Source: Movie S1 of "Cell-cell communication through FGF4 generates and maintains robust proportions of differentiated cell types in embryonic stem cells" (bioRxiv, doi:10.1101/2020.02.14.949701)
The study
The authors use mouse embryonic stem cells carrying a doxycycline-inducible GATA4-mCherry transgene. A transient pulse starts differentiation into epiblast-like or primitive endoderm-like cells, and they test what FGF4 signalling between cells does in this process.

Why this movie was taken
It shows a colony left in place, not trypsinized or sorted, as the comparison for movies of cells sorted for reporter expression. Cells carry Gata6-VNP, a short-lived nuclear Venus reporter of transcription from the Gata6 locus (a proxy for primitive endoderm-like identity), and H2B-Cerulean, a constitutive nuclear marker used for tracking. The colours are not stated in the legend; magenta is probably VNP and cyan probably H2B-Cerulean. Doxycycline was given for 6 h; filming starts 16 h after its removal, when medium was switched to N2B27 without added FGF4 or inhibitor. Single panel, widefield, 40x oil lens, one frame per 10 min; printed clock (h:min) 00:00 to 09:50. No scale bar.

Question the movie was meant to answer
How does Gata6 reporter level in individual cells behave over about 10 h in an undisturbed colony?

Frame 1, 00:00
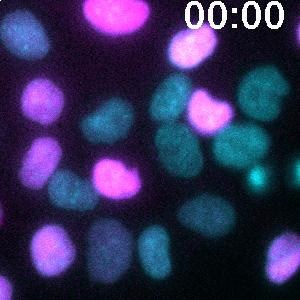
These mouse embryonic stem cells are choosing between an epiblast-like and a primitive endoderm-like identity. A doxycycline pulse supplied GATA4-mCherry, which can switch on endogenous Gata6. In embryos and stem cells, GATA6 and the epiblast factor NANOG antagonise each other, and embryos lacking Fgf4 fail to keep any endoderm-fated cells [PMC9308780]. FGF4, made mainly by epiblast-like cells, activates ERK in neighbours and favours the endoderm programme, while GATA factors repress Fgf4. Such a loop could let cells adjust fate proportions according to their neighbours. With no FGF4 added, signalling now depends on what the cells secrete. Because VNP turns over quickly, its level should follow recent Gata6 transcription, so the film tests whether individual cells hold their state in an intact colony. A companion movie supports the marker assignment: with a MEK inhibitor, the signal taken as VNP fades from nearly all nuclei while the one taken as H2B-Cerulean stays.

Sixteen hours after the pulse, the population is already heterogeneous. A few nuclei have very strong VNP, several along one side of the field are intermediate, and many show mostly H2B-Cerulean with little VNP. High cells lie directly beside low ones, so potential FGF4 producers and responders are within short signalling range. The intermediate cells may be undecided, rising or falling; one frame cannot tell. A small, compact H2B-Cerulean body lies near a second bright one cut by the field edge. They could be daughters of a mitosis just finishing, or condensed chromatin from a dying cell; one frame cannot decide.

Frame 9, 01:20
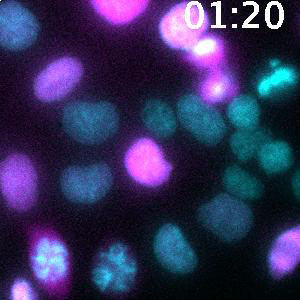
Cells in both states are dividing, and no clear switch of Gata6 state accompanies this. Two low-VNP neighbours condense their chromatin, separate it and rebuild small daughter nuclei within tens of minutes, and these still show little VNP. A third low cell has just formed a metaphase-like plate with a small chromatin piece off it, perhaps a chromosome not yet aligned. The adjacent strongly VNP-positive cell rounds up, reaches metaphase at 01:10 and separates its chromatin by 01:20. Its VNP fills the whole cell because the nuclear envelope has opened, so the diffuse signal does not mean Gata6 changed; its daughters can be judged only once their nuclei re-form. Another VNP-positive cell divides at the lower left edge, with a condensed plate at 01:00, and two cells along the lower side are also condensing.

The compact H2B-Cerulean body expanded into a small nucleus within ten minutes, so it was probably a late-mitotic daughter.

Non-dividing high and intermediate cells broadly keep their levels, although the upper intermediate cell slips by about 15%. So far, division adds related low cells beside one another, which could build local patches of one state.

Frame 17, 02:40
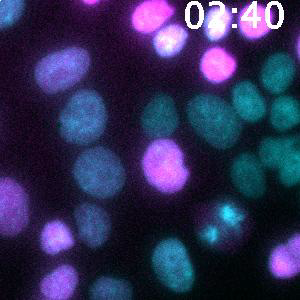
Gata6 state is passing through mitosis: sister cells match each other and resemble their mother. The strongly VNP-positive cell's daughters have re-formed nuclei by 01:50 and both remain high, so its diffuse mitotic VNP was indeed reporter released by envelope breakdown. Two more high cells in the same cluster divide around 02:00 to 02:10, also giving high daughters. Along the lower side, two neighbours reach metaphase together at 01:30, yet one yields two VNP-rich daughters and the other two low ones. The low cell with the stray chromatin piece completes anaphase, and its daughters stay low. Inherited VNP, and probably inherited regulators such as GATA factors, could explain this similarity.

Between divisions, levels do move. The upper intermediate cell loses over a third of its VNP since 01:20 without dividing, while H2B-Cerulean stays level. H2B accumulation therefore cannot explain the fall and its modest nuclear swelling explains only part, so reduced Gata6 transcription with reporter turnover is likely. The upper column cell and a low cell on the lower side instead creep upward. That lower cell goes from an intact nucleus at 02:30 to two separate chromatin masses at 02:40, with faint VNP filling the rounded cell. It is in mitosis, probably seen near anaphase.

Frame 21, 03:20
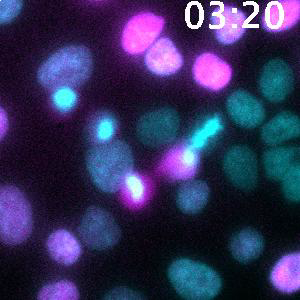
Cells across the range of Gata6 activity are dividing almost together, so high VNP has not taken them out of the cycle. Three nuclei still closed at 03:00 enter mitosis within minutes. The VNP-high central cell, its chromatin already condensing, reaches metaphase at 03:10 and anaphase by 03:20, as does a low-to-intermediate cell in the column beside it. That column cell had roughly doubled its VNP since 01:20, so it enters division on a rising course. A low cell next to the low cluster goes from a ragged prometaphase to a metaphase plate. Envelope breakdown spreads VNP through each cell: strong in the first, faint in the second and undetectable in the third, so their different levels persist into division. The high cell's two halves now lie among low neighbours, keeping the states mixed.

The lower-side mitosis separates its chromatin clearly by 02:50 and forms two matching low daughters, which probably re-import their little VNP. The upper intermediate cell is still losing VNP, now down to about 40% of its starting level, while the high cluster stays high.

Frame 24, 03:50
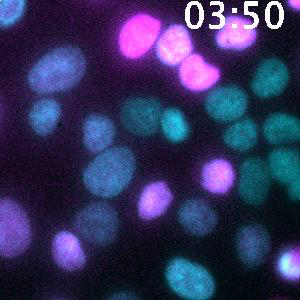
All three mitoses finish and Gata6 state passes through each again, so related cells keep similar levels even though high and low families are interspersed. The VNP-high central cell's daughters have VNP concentrated over their chromatin by 03:30, within about ten minutes of anaphase. Nuclear envelopes are probably resealing and importing reporter made before division, so this fast return says little yet about new Gata6 transcription. Both daughters stay well above their low neighbours; one looks slightly stronger by 03:50, too small a gap to call divergence.

The column cell gives two matching low-to-intermediate daughters. The metaphase low cell separates its chromatin by 03:30, and its daughters expand with almost no VNP, one joining the low cluster. A strongly VNP-positive cell at the lower edge enters mitosis by 03:30, its reporter spreading beyond the chromatin.

The upper intermediate cell's VNP is levelling off at about a third of its starting value, so the fall looks like a move to a new, lower output of Gata6 rather than a continuing slide. One of the VNP-rich daughters born on the lower side near 01:40 is also paler than it was, without a further division.

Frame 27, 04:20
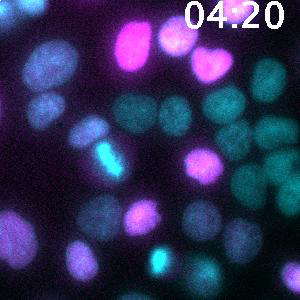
Cells with low or intermediate Gata6 activity keep entering mitosis, while the newest VNP-high family maintains its state and may be strengthening it. The H2B-rich low cell near the lower edge condenses its chromatin by 04:00, forms a plate at 04:10 and is in anaphase by 04:20: one chromatin mass is sharp, and the other is probably the blurred one opposite. The large low-to-intermediate column cell follows, its chromatin coarsening before it reaches metaphase at 04:20 with faint VNP released around it. An intermediate cell at the colony's upper corner divides too.

The central high cell's daughters both gain VNP relative to H2B-Cerulean. Import should be largely complete, so renewed Gata6 transcription is plausible, although Venus maturation and H2B spreading as nuclei expand could contribute. They increasingly match, making the earlier small difference unlikely to be divergence. The lower-edge mitotic cell leaves at least one VNP-rich nucleus, whereas the recently born low daughter expands without visible VNP, despite high neighbours.

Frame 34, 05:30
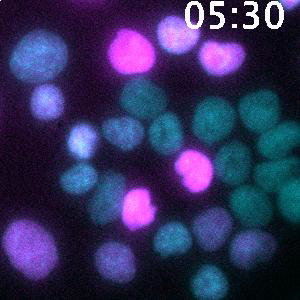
Gata6 states are now separating further without division: the two central sisters strengthen together, while weaker cells drift in both directions. The sisters' VNP climbs to the top of the display range by about 04:50, some 90 min after their anaphase, and stays there, at least matching their mother's level at the start. Nuclear import should be long finished, so active Gata6 transcription is now the better explanation, although Venus maturation may still contribute. Their parallel rise beside different neighbours suggests an inherited state, perhaps reinforced by GATA factors and FGF4 from nearby low cells.

The low cluster stays without visible VNP, although one sister lies against it. Two weak nuclei below it, sisters from the 02:50 mitosis, both gain VNP. A VNP-rich daughter on the lower side has instead lost almost half of its VNP since 02:40. The large upper cell only looks lower: its VNP is flat while H2B-Cerulean rises.

Both pending mitoses reach anaphase or telophase by 04:30, and each produces two low or low-to-intermediate daughters. The blurred lower-edge mass was indeed the second daughter. In the column, the sisters born at 03:20 had been gaining VNP together. By 05:30 one abruptly shrinks and brightens in both markers, and the other has also contracted. Only two hours after birth, this looks more like stress or early death than prophase.

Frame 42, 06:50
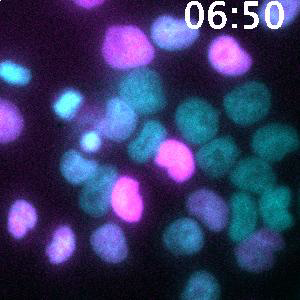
Gata6 state is now being lost from some cells, kept by others, and removed from the colony by probable death. The two column sisters born at 03:20 collapse one after the other. One shrinks to a blurred remnant in a faint haze by 06:00; the other stays compact, brightens, then by 06:50 collapses into a small H2B-bright sphere, with VNP spilling beside it and no second chromatin mass. Apoptosis fits best, although movement out of focus remains possible for either. Both had been raising VNP from a low start, but as sisters they count as one family, so they cannot show that cells of intermediate or changing identity are selected against; damage inherited through their shared division is an alternative.

In the high cluster, the strongest older cell slips modestly, and its paler neighbour loses over a third of its VNP between 05:20 and 06:40 without dividing, while the next cell stays high. The central sisters hold their gain, so a shared focus change is unlikely; reduced Gata6 transcription is plausible.

The large upper cell divides after 06:20 with little VNP around its chromatin. The lower-side VNP-positive cell, in metaphase at 06:20, forms two matching VNP-positive daughters.

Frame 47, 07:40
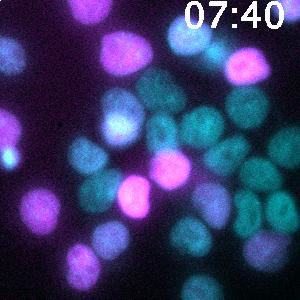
Gata6 states are now mostly holding, while mitosis adds cells near their mothers' levels and probable death removes others. The small H2B-bright sphere apparently reappears after a frame out of view, still compact, and by 07:40 has moved well away from its former neighbours. A newborn nucleus would have expanded by now, so apoptosis with expulsion of the remnant has become the stronger reading. A second, blurred H2B-rich body drifts across the upper colony and may be debris from the other lost sister.

The large upper cell finishes dividing: one daughter expands with modest VNP, and the other moves over a neighbour, where overlap prevents a fair reading.

The lower-side VNP-rich sisters swell together. VNP increasingly dominates over H2B-Cerulean in both, through import, chromatin decondensation and perhaps renewed Gata6 transcription.

The central sisters stay very high and the adjoining low cluster visibly VNP-free, so contact alone does not equalise states. In the high cluster, the strongest older cell stops falling but has not yet recovered. Its paler neighbour stays well down, so that cell has settled at an intermediate level.

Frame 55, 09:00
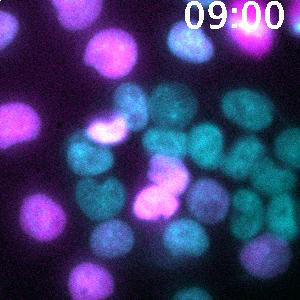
Some Gata6 states are rising again: both daughters of the upper cell, which had itself lost most of its VNP before dividing, now gain VNP. The one at the colony's left edge, clear of overlap, climbs from about 0.9 to 1.3 relative to H2B-Cerulean between 07:50 and 09:00. The one that overlapped a neighbour emerges as a small, indented nucleus whose VNP overtakes H2B-Cerulean from about 08:10 until it rivals the high cells. Their mother released little VNP in mitosis, so inherited reporter does not explain this. Renewed Gata6 transcription in both sisters probably does, with compaction adding brightness in the indented one.

The strongest older cell of the high cluster also regains much of its lost VNP. The central sisters press together. The upper one now looks weaker across part of its nucleus, but overlap or folding makes divergence doubtful. The low cluster remains without visible VNP.

The strongly VNP-positive cell near the upper right moves away from that cluster. By 09:00 VNP surrounds an H2B-bright core, probably because it has entered mitosis.

The suspected apoptotic body loses visible VNP by 08:00 while keeping H2B. It blurs from 08:40 and by 09:00 can no longer be told apart from a low column nucleus, strengthening the death reading; uptake by that neighbour is only a guess.

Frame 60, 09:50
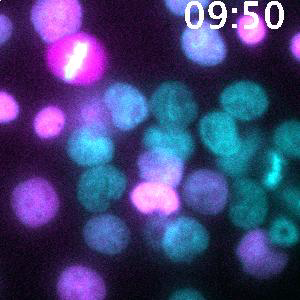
Cells at the VNP extremes still pass their Gata6 state through division, but the central sisters now appear to diverge. The upper sister loses over a third of its VNP since 09:00 with little change in H2B-Cerulean, while the lower stays bright, even as their overlap shrinks. Falling Gata6 transcription with rapid reporter turnover is plausible, though overlap or focus may contribute. The weak sisters born at 02:50 have separated too: one has reached a clearly intermediate level, the other has not.

The high cell at the upper right reaches metaphase by 09:10. The left-edge high cell follows at 09:20, is in anaphase by 09:30, and gives two VNP-rich daughters. The strongest older cell of the high cluster, its VNP recovered, forms a plate at 09:50. Two VNP-free cells in the low cluster also divide: one leaves a small ring-shaped nucleus, probably a telophase daughter seen end-on, and the other is in metaphase.

The small indented nucleus compacts, breaks into two bright bodies at 09:30, then fades to VNP haze. If it was the upper cell's daughter, born under three hours earlier, apoptosis is likelier than mitosis. Its sister survives with raised VNP, so the rise itself was not only pre-death compaction. Another H2B-bright remnant appears beside a low cell below the central sisters by 09:30, probably debris from a further death or an earlier one.

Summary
Mouse embryonic stem cells leave a transient GATA4 pulse in different Gata6 states. In other work, GATA factors sustain the endoderm programme while NANOG-expressing cells oppose it and supply FGF4; this movie shows neither FGF4 nor ERK. VNP-high, intermediate and low cells already sit side by side at 00:00. Cells in all these states divide. At mitosis VNP spreads through the cell, then returns to daughter nuclei within about ten minutes, so sisters usually begin alike and resemble their mother (01:50, 03:30, 09:30). The low cluster grows without visible VNP, partly by division. Between the extremes, levels move both ways. The upper intermediate cell loses about two thirds of its VNP without dividing (00:00–04:00), then both its daughters regain VNP (07:50–09:00). A VNP-rich lower-side daughter fades steadily from 02:20 to 09:50, and a paler cell of the high cluster drops between 05:20 and 07:00. A nearly VNP-free lower-side cell and a column cell rise, and so do their daughters. The central high cell's daughters strengthen together until about 04:50, but by 09:50 one has fallen well below the other. Several cells probably die: two column sisters (05:30–06:50) and one upper-cell daughter (about 09:30). The colony remains mixed at 09:50.

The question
The movie answers partly. Over about 10 h the extremes are stable: the low cluster stays VNP-free at 04:20, 07:40 and 09:50, and most high families stay high through division. Intermediate cells are not. Relative to H2B-Cerulean, VNP in the upper cell falls from about 2 to 0.6, and in the lower-side daughter from about 1.5 to 0.5. In the lower-side low lineage it climbs from about 0.1 to 1.1 in one branch. So changes in opposite directions occur in one undisturbed colony and the mixture persists. I saw no secure jump between VNP-free and VNP-high. Cells leaving view, overlap, widefield blur and a VNP display that saturates in the brightest nuclei limit this. In the companion movie with a MEK inhibitor nearly all sorted nuclei lose VNP, so the Gata6 state can depend on ERK signalling, but this single colony does not itself test that.

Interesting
1. Intermediate cells drift up and down while extremes hold, and sisters can move together (upper-cell daughters) or separate (central sisters). Inherited regulators might set the early course and local FGF4 the later one. I am confident of the drift and moderately confident that the central sisters diverge, since they overlap. Confocal tracking with an ERK reporter, with and without an FGF receptor inhibitor, would test this.

2. The VNP-free cells stay low beside VNP-high cells. Their patch could reflect shared ancestry, or a state that no longer responds to FGF4. The persistence is clear, the cause unknown. Lineage barcoding would separate ancestry from position; adding FGF4 while imaging VNP and ERK would test responsiveness.

3. The three best-followed probable deaths involve cells born two to four hours earlier whose VNP was rising, and two of them are sisters from one mitosis. Changing identity might reduce survival, or a faulty division might doom both sisters. Compaction also brightens the reporter just before collapse, though the column sisters' VNP rose before they shrank, and the third cell's surviving sister rose as well. With only two families I hold this weakly. A live caspase reporter across many colonies, plus caspase inhibition, would show whether death depends on VNP history or on lineage.

